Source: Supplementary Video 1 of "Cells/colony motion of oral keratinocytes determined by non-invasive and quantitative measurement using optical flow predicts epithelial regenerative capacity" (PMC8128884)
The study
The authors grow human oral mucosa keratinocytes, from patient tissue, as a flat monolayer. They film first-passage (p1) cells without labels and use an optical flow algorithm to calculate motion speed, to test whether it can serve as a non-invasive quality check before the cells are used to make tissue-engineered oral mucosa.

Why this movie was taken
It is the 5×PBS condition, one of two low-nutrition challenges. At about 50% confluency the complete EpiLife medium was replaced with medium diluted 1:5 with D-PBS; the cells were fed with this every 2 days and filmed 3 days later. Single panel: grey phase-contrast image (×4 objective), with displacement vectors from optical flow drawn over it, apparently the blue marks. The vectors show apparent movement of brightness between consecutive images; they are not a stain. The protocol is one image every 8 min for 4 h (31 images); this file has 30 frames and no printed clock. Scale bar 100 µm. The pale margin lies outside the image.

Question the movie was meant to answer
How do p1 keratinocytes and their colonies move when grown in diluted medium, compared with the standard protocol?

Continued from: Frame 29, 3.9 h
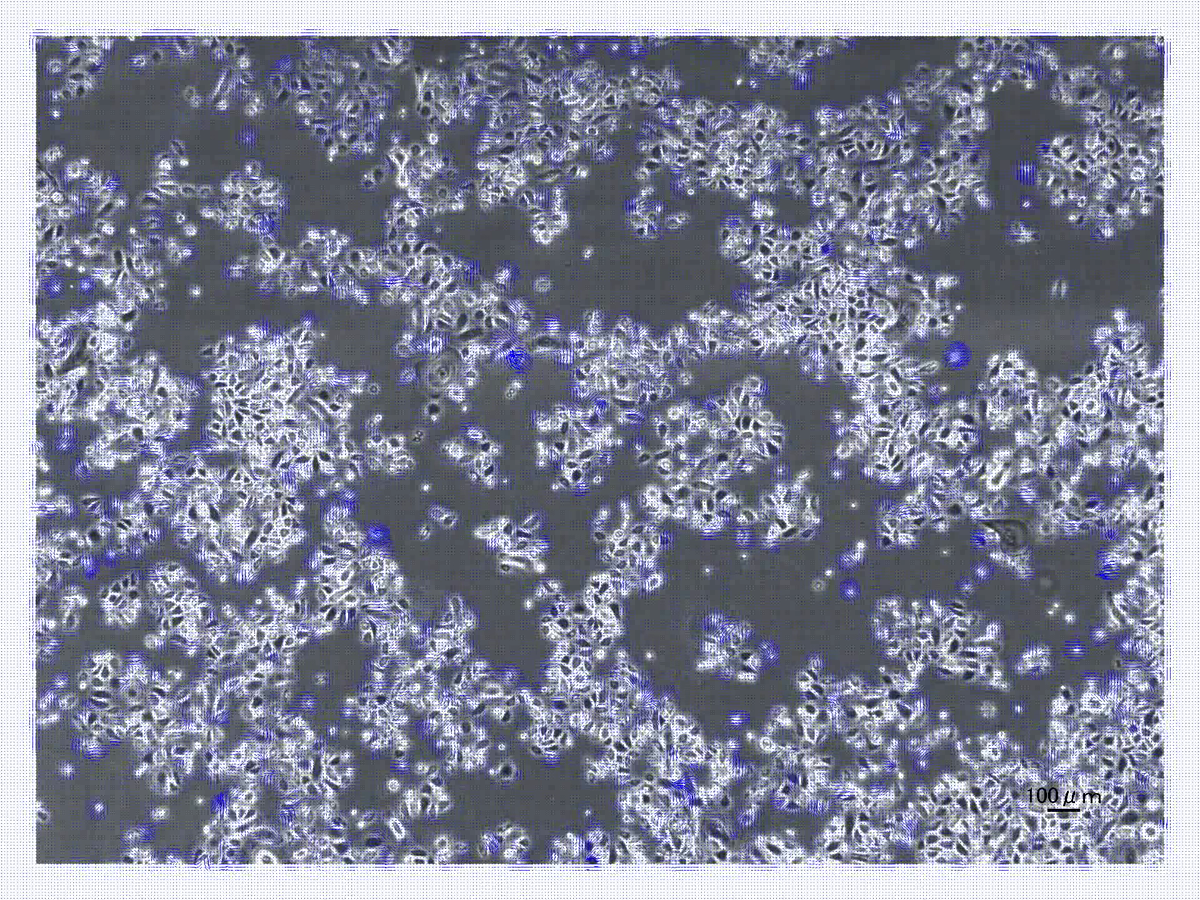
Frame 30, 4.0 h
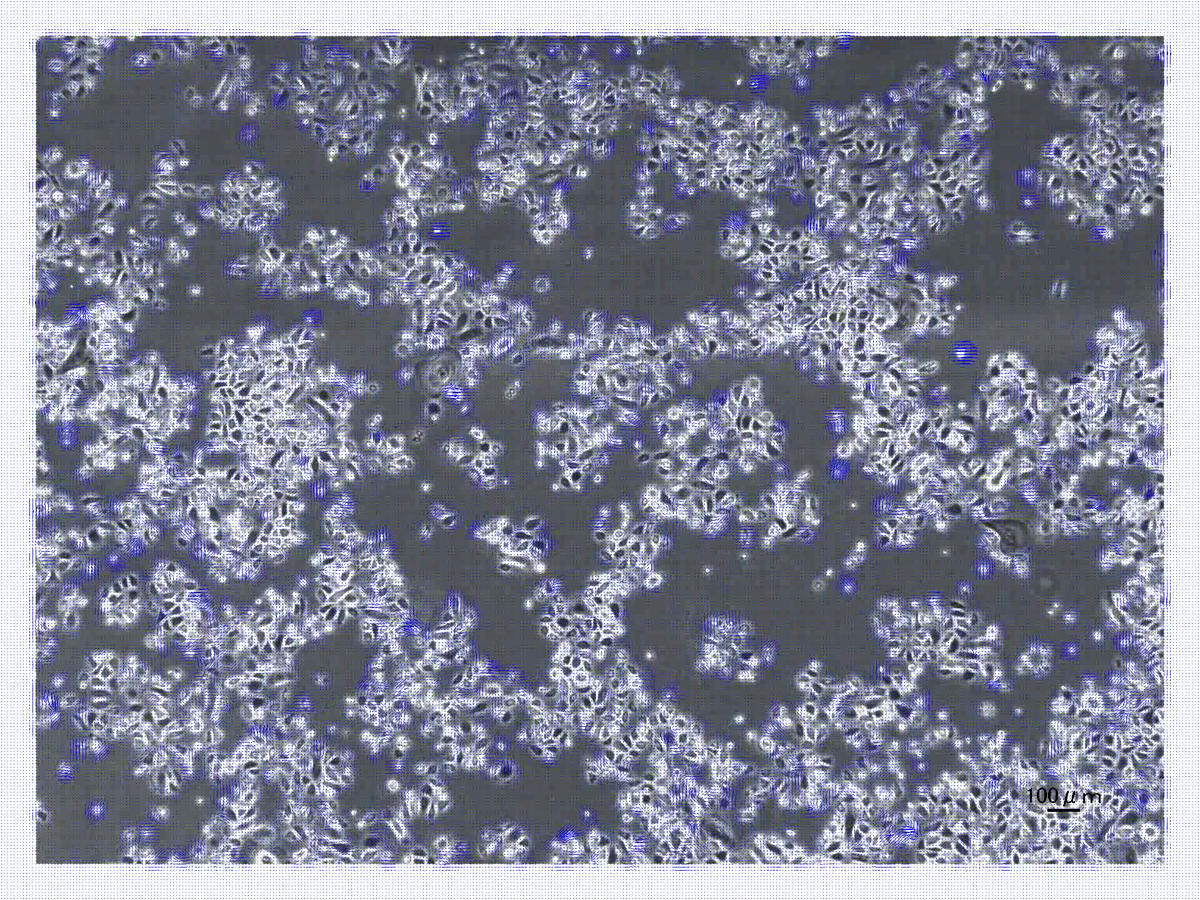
Over this last step of about eight minutes, the keratinocytes keep contracting and shuffling locally, and no colony visibly gains ground. At the dense left colony's right margin, the strongly vectored patch fades without leaving an advanced edge. Meanwhile a small cell beside the upper large flat cell becomes active while the flat cell stays put. Such short pulses fit brief cycles of protrusion and actomyosin contraction, though one interval cannot separate these from wobble or brightness change.

The two travelling round cells keep going: the one in the upper right gap moves about 20 µm farther out, and the one that left the right-hand island moves nearly as far, toward the small group above it. Persistence in both, in different directions, suggests self-driven movement, although their adhesion is not shown. The three small cells beside the left colony remain together, as they have since the start, with no sign of division.

Nutrients were diluted, but starvation was not shown. These cells remain motile with little net spreading after the first hour; whether dilution slowed them needs a matched control.

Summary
Oral keratinocytes form colonies in which traction on the substrate, probably from lamellipodia and integrins, competes with junctions that hold neighbours together. After three days in diluted medium, both activities persist. In the first hour, cell-free space shrank by about a tenth as colony edges crept outward and a notch in the dense left colony lost about half its area; afterwards the gaps held nearly steady. Typical apparent motion fell by about a fifth by 2 h and stayed low. From 0.6 to 1.7 h, one isolated cell crossed part of the upper-central gap, about 130 µm, and reached a small group, while an edge cell ran along the left colony's arm and settled at its tip without closing the gap to the satellite cluster. Around 2.2 h a cell rounded for about 15 minutes, then re-spread without visible division. By 2.8 h a row of flat cells filled the neck between the right-hand island and the colony below. From 2.8 to 4.0 h single cells left that island's left and top edges, one cell joined the small lower-central island, and a round cell travelled away from an edge in the upper right gap. The main gaps remained open at 4.0 h.

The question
The movie answers this partly. It shows how these p1 cells move: intermittent local shuffling, single-cell travel at about 100-130 µm/h, contact exchange, and colonies that barely spread after the first hour. Measured the same way, the median apparent speed over cell areas is about 20-24 µm/h here, about 12 µm/h in the 1:20 dilution movie once it settles, and about 40 µm/h in the paper's representative movie. This order fits slower motion with stronger dilution, but the representative movie's medium is not stated, its cells are sparser, and each is a single field. The values also include noise and respond to wobble, shape and brightness changes. So slowing is suggested, not shown. In oral keratinocytes, removing EGF from complete EpiLife lowers motion speed (PMC10392064), so loss of EGF is a plausible cause among several. The comparison needs matched density, replicate fields and several patients' cells.

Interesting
Very large, flat cells stay put while small neighbours rearrange. One, beside a right-hand colony, persists throughout; another, near the left-central gap, is present from the start and loses its bright halo by 1.7 h, probably flattening in place. Their stillness is fairly certain; senescence or differentiation is a guess. Test with SA-β-gal and p16, involucrin, and tracking.

Some round cells make net progress in different directions while nearby debris stays fixed, notably at 3.3–4.0 h. Drift is therefore unlikely, but whether this is lamellipodial or amoeboid-like crawling is unknown. Test with viability dye, actin imaging and contractility inhibitors.

Edge bursts mostly end on contact or fade without colony advance, suggesting that cohesion or uncoordinated traction limits spreading; the pattern is fairly certain, the mechanism is not. Test with traction-force imaging, E-cadherin blockade, and separate restoration of growth factors, calcium and nutrients.

Three small cells beside the left colony stay together for four hours, pivoting around one another without division or travel. This suggests cohesion can hold even tiny groups in place.

